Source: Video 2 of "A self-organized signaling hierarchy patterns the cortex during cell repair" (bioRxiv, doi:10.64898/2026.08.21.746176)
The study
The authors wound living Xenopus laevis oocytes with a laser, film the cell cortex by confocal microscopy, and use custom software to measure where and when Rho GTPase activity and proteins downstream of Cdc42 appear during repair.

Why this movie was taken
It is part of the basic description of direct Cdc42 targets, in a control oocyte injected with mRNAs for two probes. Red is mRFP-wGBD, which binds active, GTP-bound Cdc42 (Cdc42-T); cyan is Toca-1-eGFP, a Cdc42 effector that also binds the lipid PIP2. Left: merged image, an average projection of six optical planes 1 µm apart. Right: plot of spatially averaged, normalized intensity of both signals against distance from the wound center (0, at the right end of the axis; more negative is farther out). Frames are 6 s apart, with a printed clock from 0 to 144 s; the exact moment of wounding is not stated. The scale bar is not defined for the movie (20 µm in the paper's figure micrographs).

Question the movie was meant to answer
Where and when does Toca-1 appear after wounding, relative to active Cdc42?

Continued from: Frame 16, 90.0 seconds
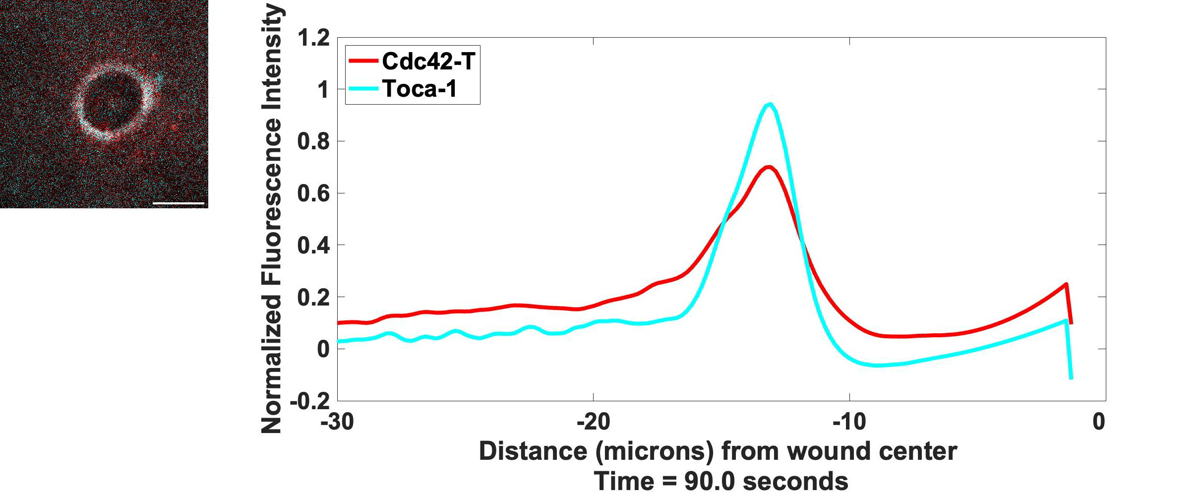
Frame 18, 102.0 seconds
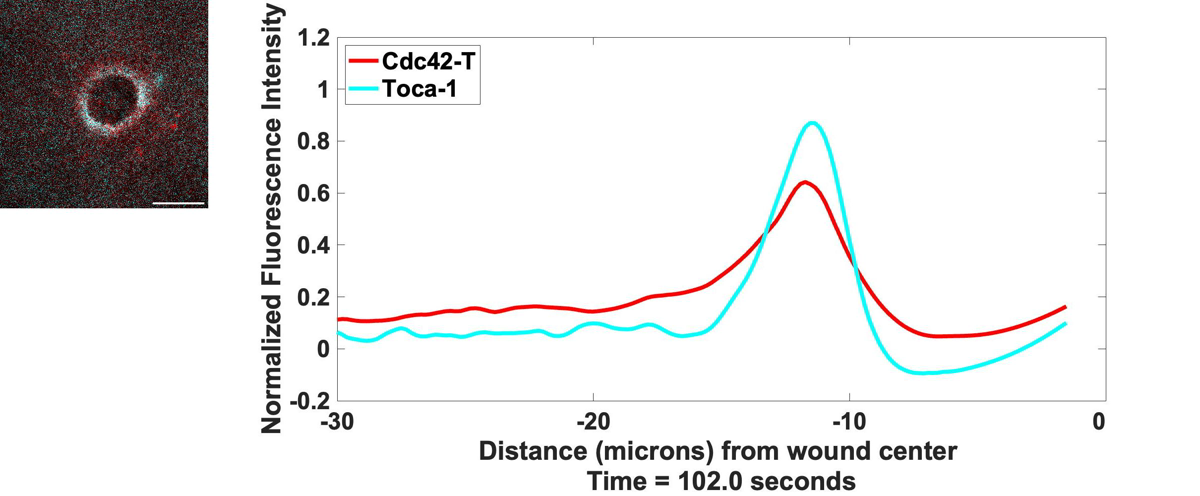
The oocyte keeps closing its ring, and Cdc42 activity and Toca-1 now decline together. Cdc42-T falls from 0.70 to 0.64 and Toca-1 from 0.94 to about 0.87 by 96 s, then both peaks level off. The total of each around the ring nevertheless falls by about 16%, because the circumference shrinks by about 11%. The slower Toca-1 loss I described at 90 s is therefore not continuing, and the steady peaks are held up by concentration into a smaller ring.

The Cdc42-T peak advances to 11.7 µm, still about 0.12 µm/s. Toca-1's peak, at 11.4 µm, is now level with or slightly inside it, while a broad Cdc42-T tail persists behind with little Toca-1, and a few compact Cdc42-T foci beyond the ring carry no comparable Toca-1. Thus a simple delayed-follower model no longer fits; membrane or N-WASP binding might favor Toca-1 nearer the wound. Toca-1 also stays slightly below baseline inside the ring, consistent with poor binding there. The outer cluster remains behind, again favoring treadmilling.

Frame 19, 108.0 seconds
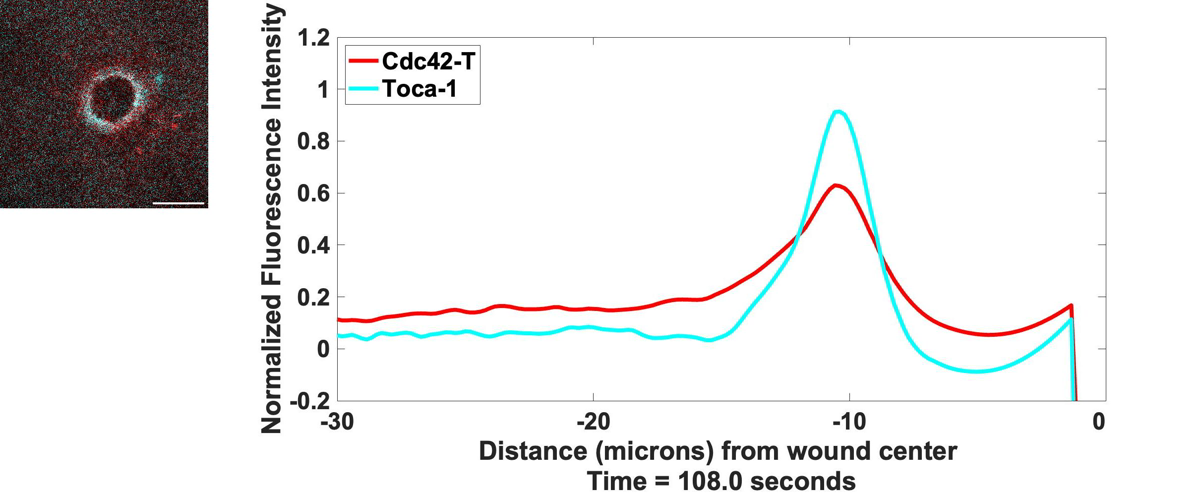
The oocyte keeps closing the wound by advancing its Cdc42 zone, and Toca-1 now travels with it almost in register. The peaks of Cdc42-T and Toca-1 reach about 10.5 and 10.4 µm, so the slight inward lead of Toca-1 I noted at 102 s was probably not meaningful, and neither was the membrane preference I inferred from it. The step of 1–1.2 µm is faster than the recent 0.12 µm/s, but one interval of an uneven ring does not establish acceleration.

Cdc42-T holds at 0.63, whereas Toca-1 rises from 0.87 to 0.92. Because Toca-1's band narrows slightly and the circumference shrinks by about 10%, concentration can explain this gain without new net recruitment. Around 9 µm both signals rise, while near 13 µm both fall, and the outer Toca-1 cluster stays put: activation and binding ahead are probably still matched by inactivation and release behind. Cdc42-T's outer tail persists, now with a weaker Toca-1 shoulder.

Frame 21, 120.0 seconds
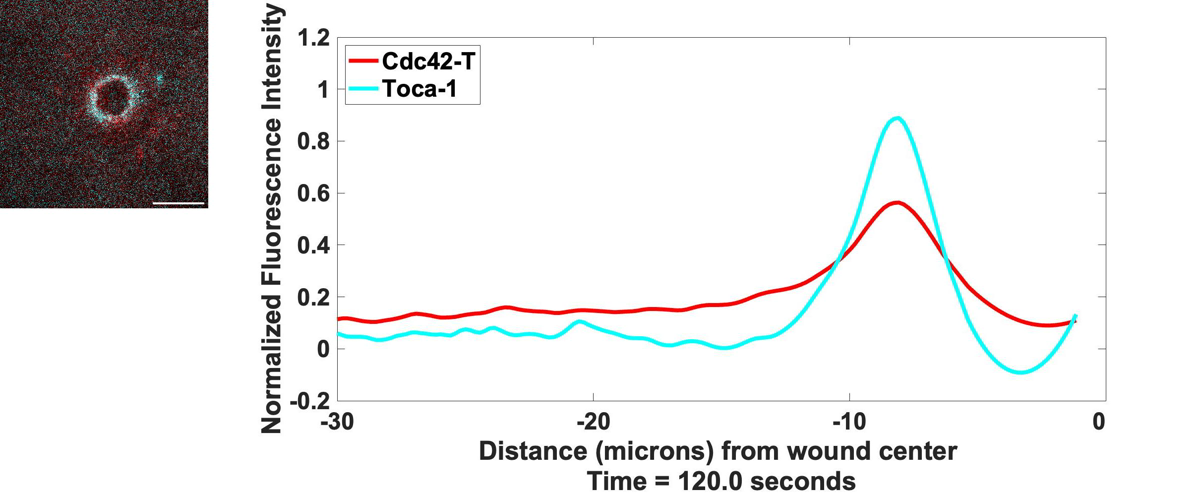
The oocyte is closing its ring faster, even as Cdc42 activity keeps declining. The shared peak of Cdc42-T and Toca-1 moves from about 10.5 through 9.3 to 8.2 µm. With the step before, that makes three intervals near 0.2 µm/s rather than 0.12, so the acceleration I doubted at 108 s now looks real. The ring stays slightly oval, and its center has shifted by about 3 µm since the zones formed while the outer Toca-1 cluster stayed put, so opposite sides of the wound are closing unequally.

Cdc42-T falls from 0.63 to 0.56, whereas Toca-1 slips only from 0.92 to 0.89. The circumference shrinks by about 22% and Toca-1's total by about 12%, so Toca-1 is still leaving overall, with compaction sustaining its peak. Behind the ring, Toca-1's shoulder disappears and Cdc42-T's tail weakens, consistent with release and inactivation. The cortex left outside is not uniformly cleared, however: small, faint Cdc42-T rings and foci begin to show there without Toca-1.

The outer Toca-1 cluster remains near 20 µm, but it now lies too far away to test for flow beside the ring, so treadmilling and contraction could both contribute.

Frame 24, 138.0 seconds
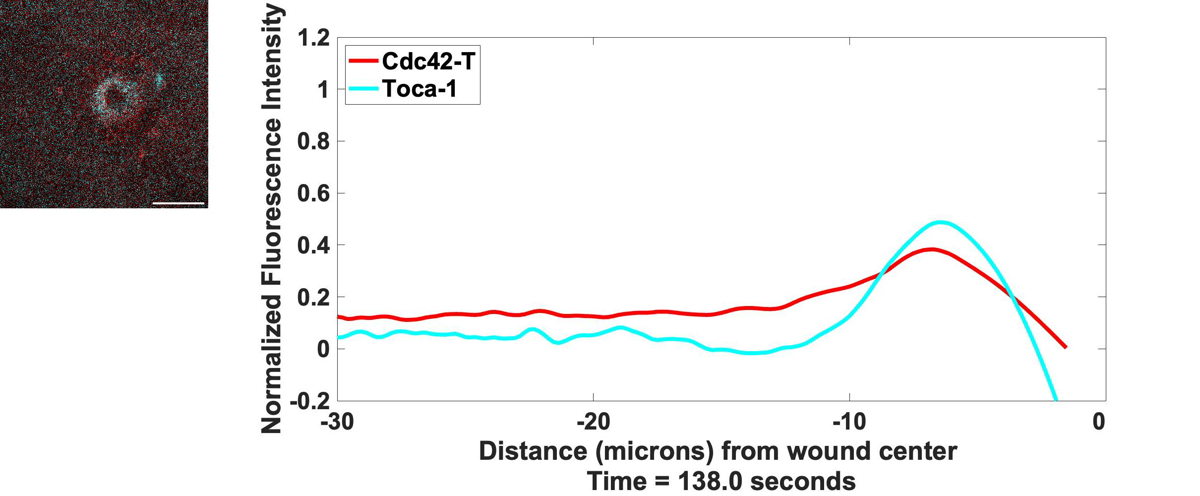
The oocyte is now dismantling its Cdc42 zone while the ring keeps closing. Cdc42-T falls steadily from 0.56 to 0.38, and Toca-1 drops from 0.89 to 0.49, with its largest loss in the last 6 s. Summed around the ring each falls by almost half, so compaction no longer sustains the Toca-1 peak. Toca-1 is probably releasing as Cdc42-GTP is lost. The outer cluster remains bright, which argues against bleaching or focus loss alone.

The shared peak slows from about 0.13 to below 0.1 µm/s, reaching 6.4–6.8 µm, so the faster travel at 120 s was short-lived. The ring's inner edge advances further than its outer edge: Toca-1 at 5 µm rises from near zero to about 0.4, leaving a smaller, still unclosed center, through new binding or cortex drawn in by contraction, although an uneven ring would also broaden the averages.

Outside the fading zone, Cdc42-T now outlines a cluster of small rings about 3 µm across, roughly 10–18 µm from the wound, that lack clear Toca-1. They are probably membrane compartments, perhaps fused or internalized vesicles, carrying active Cdc42, though no membrane marker shows this. They are a second site in this cell where active Cdc42 does not gather Toca-1.

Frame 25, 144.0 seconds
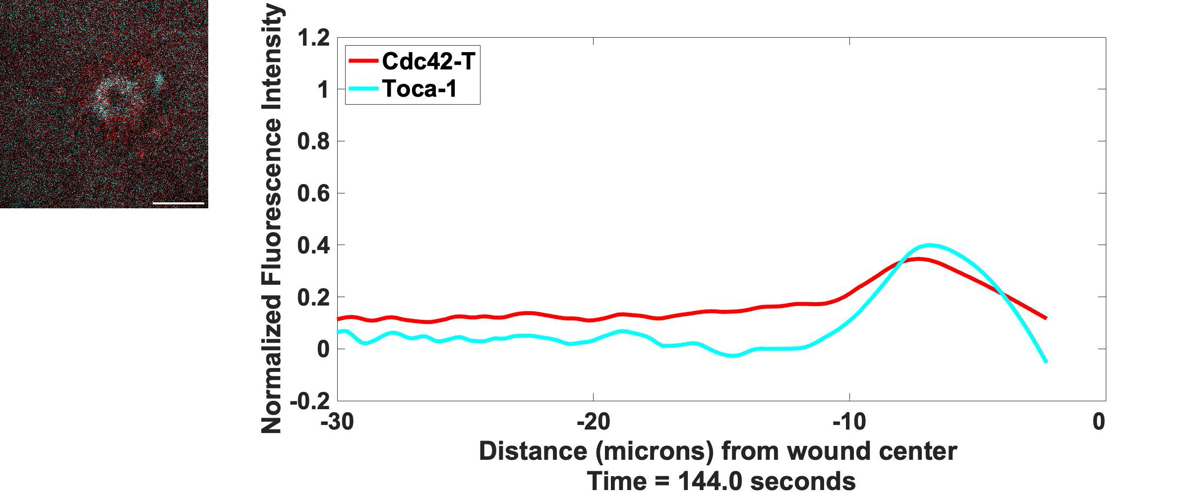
The oocyte is still switching off its Cdc42 zone and releasing Toca-1, and the ring's inward travel has stalled before the center closes. Cdc42-T falls from 0.38 to about 0.35 and Toca-1 from 0.49 to 0.40. The shared peak lies about 0.5 µm farther out, near 7 µm, but neither protein clearly gains on the outer flank. Greater loss on the inner flank, or a small change in the measured center or shape of the faint ring, explains this better than a real retreat. Toca-1 at 5 µm drops to about 0.3, so the inward spreading I described at 138 s was not sustained. The outer cluster keeps its brightness, so the ring's fading is unlikely to be bleaching or focus. The small Cdc42-T rings outside also persist, nearly in place, as the main zone fades.

Over the whole movie, Toca-1 joined only the outer Cdc42 zone, about one frame after active Cdc42 appeared there, then moved and declined with it. Its absence from the inner zone and from the late Cdc42-T rings suggests that Cdc42-GTP is not sufficient, perhaps because suitable PIP2-containing membrane is missing. The early central spot remains unexplained.

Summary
The frog oocyte repairs a hole by organizing Cdc42 activity in its cortex around the wound; in earlier work, Cdc42 drives the actin assembly that helps close it. Here the cortex is quiet until about 12 s, and wounding probably falls between 12 and 18 s. A spot in the Toca-1 channel flashes at the wound center at 18–24 s, then fades. Active Cdc42 appears in an inner zone near 11 µm and, more weakly, an outer zone near 22 µm at 30 s; both are clear by 36 s. The inner zone collapses by 60 s; the outer one sharpens, recruits Toca-1 (faintly at 36 s, clearly at 42 s) and moves inward. Peak height is greatest at 72 s for Cdc42-T and 78 s for Toca-1, but summed around the ring Cdc42-T is already falling from about 54 s, while Toca-1 holds until about 78 s. The shared ring reaches about 7 µm by 144 s, with both signals much reduced and the center still open. From about 114 s, small Cdc42-T rings without clear Toca-1 show outside the closing zone. Activation ahead with inactivation behind probably drives the early movement, since a nearby Toca-1 cluster stays put; contraction may contribute later. Actin, myosin, Rho and membrane lipids are not imaged.

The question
Toca-1 concentrates in the outer Cdc42 zone, about one frame (6 s) after active Cdc42 is first seen there, and peaks one frame later. It first lies on the outer side of the Cdc42-T peak, about 0.6 µm behind at 60–66 s, and is nearly in register from about 90 s. It does not concentrate in the inner Cdc42 zone. The movie answers where clearly (36–60 s and 102 s) but when only partly: frames are 6 s apart, wounding time is inferred, and a weaker Toca-1 signal could exaggerate the lag. The central spot at 18–24 s precedes detectable Cdc42 activity, but may not be true recruitment. One oocyte cannot show variability.

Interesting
First, the inner Cdc42 zone disappears without gaining Toca-1, and the late Cdc42-T rings also lack it. Other oocytes of the study show inner Cdc42-T without Arp2/3 or cortactin, so the whole actin-assembly pathway may be missing there. Toca-1 binds Cdc42 weakly (PMC4919469), so Cdc42-GTP may be insufficient without suitable membrane, such as PIP2-rich plasma membrane. I am confident of the pattern, not the cause; image PIP2 and membrane probes with depth-resolved sections, and test Toca-1 lacking lipid or Cdc42 binding.

Second, the central flash could mark Toca-1 on curved membrane during patching, or laser-induced fluorescence. Oocytes expressing cortactin or p190 show lasting central signal in both channels, so the later overlap here is probably nonspecific, but none of the oocytes compared shows the same brief flash in one channel. Confidence is low; wound oocytes expressing eGFP alone or no probe, and image faster.

Third, between 54 and 78 s ring-summed Cdc42-T falls by over 40% while Toca-1 falls only about 5%; from 78 to 144 s both fall by about three quarters. Lipid or N-WASP binding may hold Toca-1 for a while, then release follows Cdc42. Confidence is moderate for the divergence and low for the mechanism; measure ring totals in many oocytes, and photobleach Toca-1 mutants lacking the SH3 or F-BAR domain.

